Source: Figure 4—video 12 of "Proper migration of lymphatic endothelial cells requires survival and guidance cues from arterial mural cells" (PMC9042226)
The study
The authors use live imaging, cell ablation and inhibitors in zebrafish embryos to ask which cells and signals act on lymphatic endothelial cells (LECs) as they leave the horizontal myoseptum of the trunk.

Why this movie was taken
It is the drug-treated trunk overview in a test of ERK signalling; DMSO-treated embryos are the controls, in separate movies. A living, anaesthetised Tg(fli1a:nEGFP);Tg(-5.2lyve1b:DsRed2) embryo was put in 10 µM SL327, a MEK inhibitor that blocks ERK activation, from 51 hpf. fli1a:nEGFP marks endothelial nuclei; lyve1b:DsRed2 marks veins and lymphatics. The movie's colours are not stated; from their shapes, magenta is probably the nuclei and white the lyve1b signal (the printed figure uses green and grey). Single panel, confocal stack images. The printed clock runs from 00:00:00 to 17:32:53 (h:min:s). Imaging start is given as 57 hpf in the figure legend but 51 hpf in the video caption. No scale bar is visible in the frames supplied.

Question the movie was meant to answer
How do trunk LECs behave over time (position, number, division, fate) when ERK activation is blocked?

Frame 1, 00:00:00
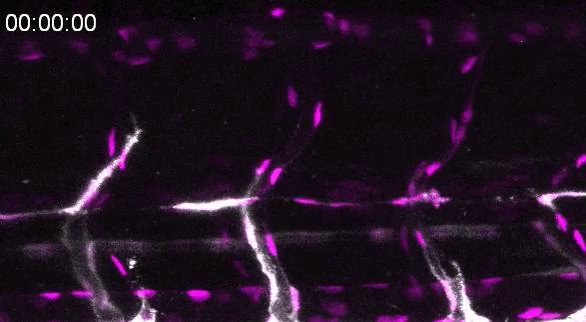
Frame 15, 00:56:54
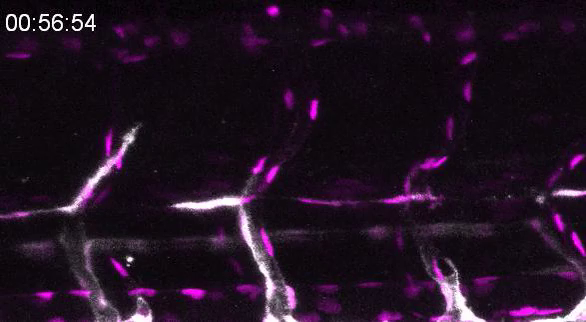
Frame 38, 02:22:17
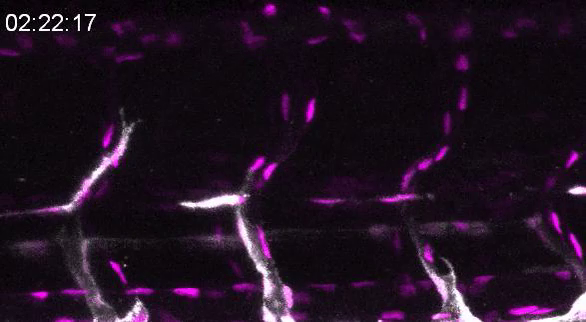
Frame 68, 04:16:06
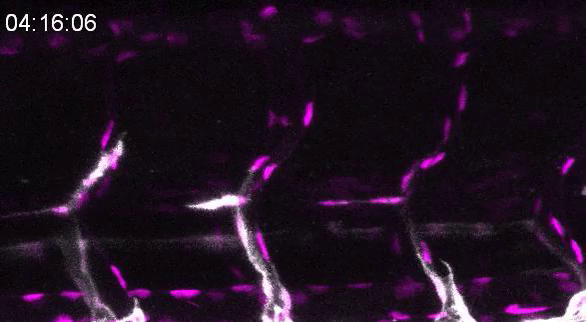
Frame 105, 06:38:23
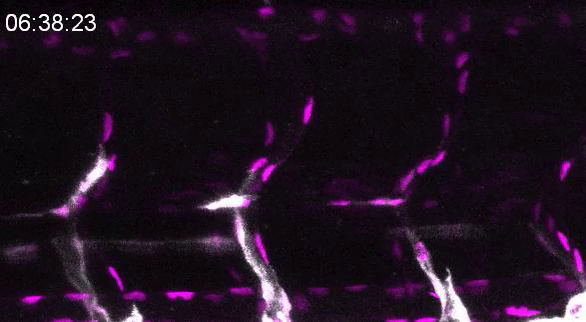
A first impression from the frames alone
Blocked LECs retract to vessel junctions and then hold, rather than simply freezing. The frames show the spindle LEC keeping its nucleus at the junction while its free end shortens by about half over roughly nine hours, with little change afterwards. The LEC nuclei beside the first vessel and in the third segment also slide toward their junctions. A plain migration block predicts LECs stretched in place. Directed withdrawal to one anatomical site, followed by a plateau, suggests (inference) that the junction is a strong adhesive or attractive anchor that ERK-driven outward protrusion normally has to overcome.

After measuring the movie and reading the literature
Drug-blocked lymphatic cells pull in their ends
In one fish embryo with the ERK growth signal blocked, lymphatic cells in four neighbouring segments pulled in their ends or slid back, toward a vessel junction in three and away from the nearest one in the fourth; the study already plots such backward movement, and its cause is untested.

What could not be tested comes first. There is one SL327 embryo on film, no washout, no adhesion or actin marker, and no valid length measurement in DMSO, where bleaching spoiled my threshold. The cause is therefore untested.

Lymphatic cells normally stretch along the myoseptum and climb the arteries. The first reader saw blocked cells shorten to vessel junctions and hold, and proposed an anchor. The shortening is real: ends withdraw or cells slide back in 4 of 4 segments. The spindle cell at the second vessel goes from 66 to 32 px in ten hours and stays at 29-32 px to 17 h, its tip from 75 to 25 px from the vein stem. In the third segment two weakly labelled nuclei meet at about 9.5 h. Beside the first vessel a nucleus reaches the junction by 4.7 h.

The generalisation fails in two ways. The hold is seen in 2 of 3 cells or sprouts that stay in view: the first-vessel sprout keeps shrinking, 101 to 57 to 34 px, and the paper marks it for death. Direction is toward the local junction in 3 of 4: at the right edge a bright end leaves the vessel bend at 0.95-1.4 h and moves about 40 px away before leaving the frame. A thin process reappears there at 7.6 h, and the next junction is off-frame, so this weakens the anchor idea rather than disproving it. In one Vegfc-trapped cell, a different perturbation, both ends converge, 44 to 16 um.

I no longer claim that SL327 cells in general collapse onto their own bodies: two nuclei themselves travel to the junction, which favours the first reader. The more cautious reading is loss of extension and of neighbour contacts without one proven target, about 50%; the anchor keeps about 20%.

Controls, by eye: the DMSO strand stays largely continuous and its sprout advances, yet one DMSO end withdraws, and a no-heat-shock cell pulls in side processes while advancing.

The paper already states regressed migration and plots negative tracks that flatten late, though some stay positive; Figure 5 plots the same for Vegfc trapping. Related sprout retraction at an earlier step is known. What is left is horizontal shortening with a hold, in one bright cell of one embryo.

Verdict: observation partly confirmed; anchor not supported; retraction itself in the source paper.

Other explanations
1. Junction as adhesive or attractive anchor (first reader). For: 3 of 4 segments, including two moving nuclei. Against: segment 4 leaves its junction by 1.4 h, although an off-frame junction cannot be excluded; segment 1 sprout does not hold; the sFlt4 cell shortens from both ends. No ablation or adhesion test. About 20%.
2. Early dying. For: Figure 4H marks death in the segment 1 sprout of this embryo; 7 of 12 cells die in the paper. Against: segment 2 LEC is stable in length from 10 to 17 h. About 13% as the main cause; it may contribute in segment 1.
3. Recoil after breakage of strands between LECs. For: beads in the segment 3-4 gap and quick detachment in segment 4. Against: segment 2 takes 9-10 h. About 10% as the main cause.
4. Ordinary withdrawal of processes, seen without block. For: the no-heat-shock LEC pulls in horizontal processes within about 2.6 h, and a DMSO strand end withdraws. Against: those cells or their neighbours advance at the same time. Rates were not compared. About 5%.
5. Drift, focus, bleaching, saturation. Lengths are drift-free and half-maximum agrees with fixed threshold. About 2%.

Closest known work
Nearest, opened: PMC9042226 (source). Same: SL327 LECs regress, plotted as dorso-ventral nuclear tracks, in this same embryo. Different: no horizontal cell length, no junction. Left as new: only the horizontal shortening and its direction, one embryo.
PMC6516831 (opened at search terms): MZyap1 mutant sprouts from the cardinal vein retract; SL327 lowers myoseptal LEC number 8.6 -> 4.4; no junction retraction in passages read.
PMC8205915 (opened at search terms): grb2b sprouts retract to the cardinal vein on meeting an artery with high Notch; earlier step.
PMC8308560 (opened at search terms): states that MEK inhibitors block lymphatic sprouting; no retraction passage.
PMC8175085 (opened at search terms): biosensor confirms SL327 turns off ERK in blood vessels; no LEC retraction in passages read.
PMC10129328 (title and abstract only).

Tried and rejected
1. Strand occupancy by fixed threshold: falls in DMSO (0.61 -> 0.22) as well as SL327 (0.32 -> 0.13); on its face against a drug-specific loss, but the DMSO vein stem dims 244 -> 57 while normalised images show the strand largely intact. So no valid quantitative DMSO comparison exists. 2. First kymograph used the wrong rows, redone in a check. 3. First sFlt4 run was clipped and misread the scale bar, redone in a check with 108 px = 50 um estimated from the drawn bar. 4. Segment 1 base jumps when components merge, replaced by tip-to-junction. 5. My earlier claim that SL327 cells collapse toward their own bodies: withdrawn as a general statement, because two nuclei move and segment 4's body is unseen. 6. No microns are given for the main movie.

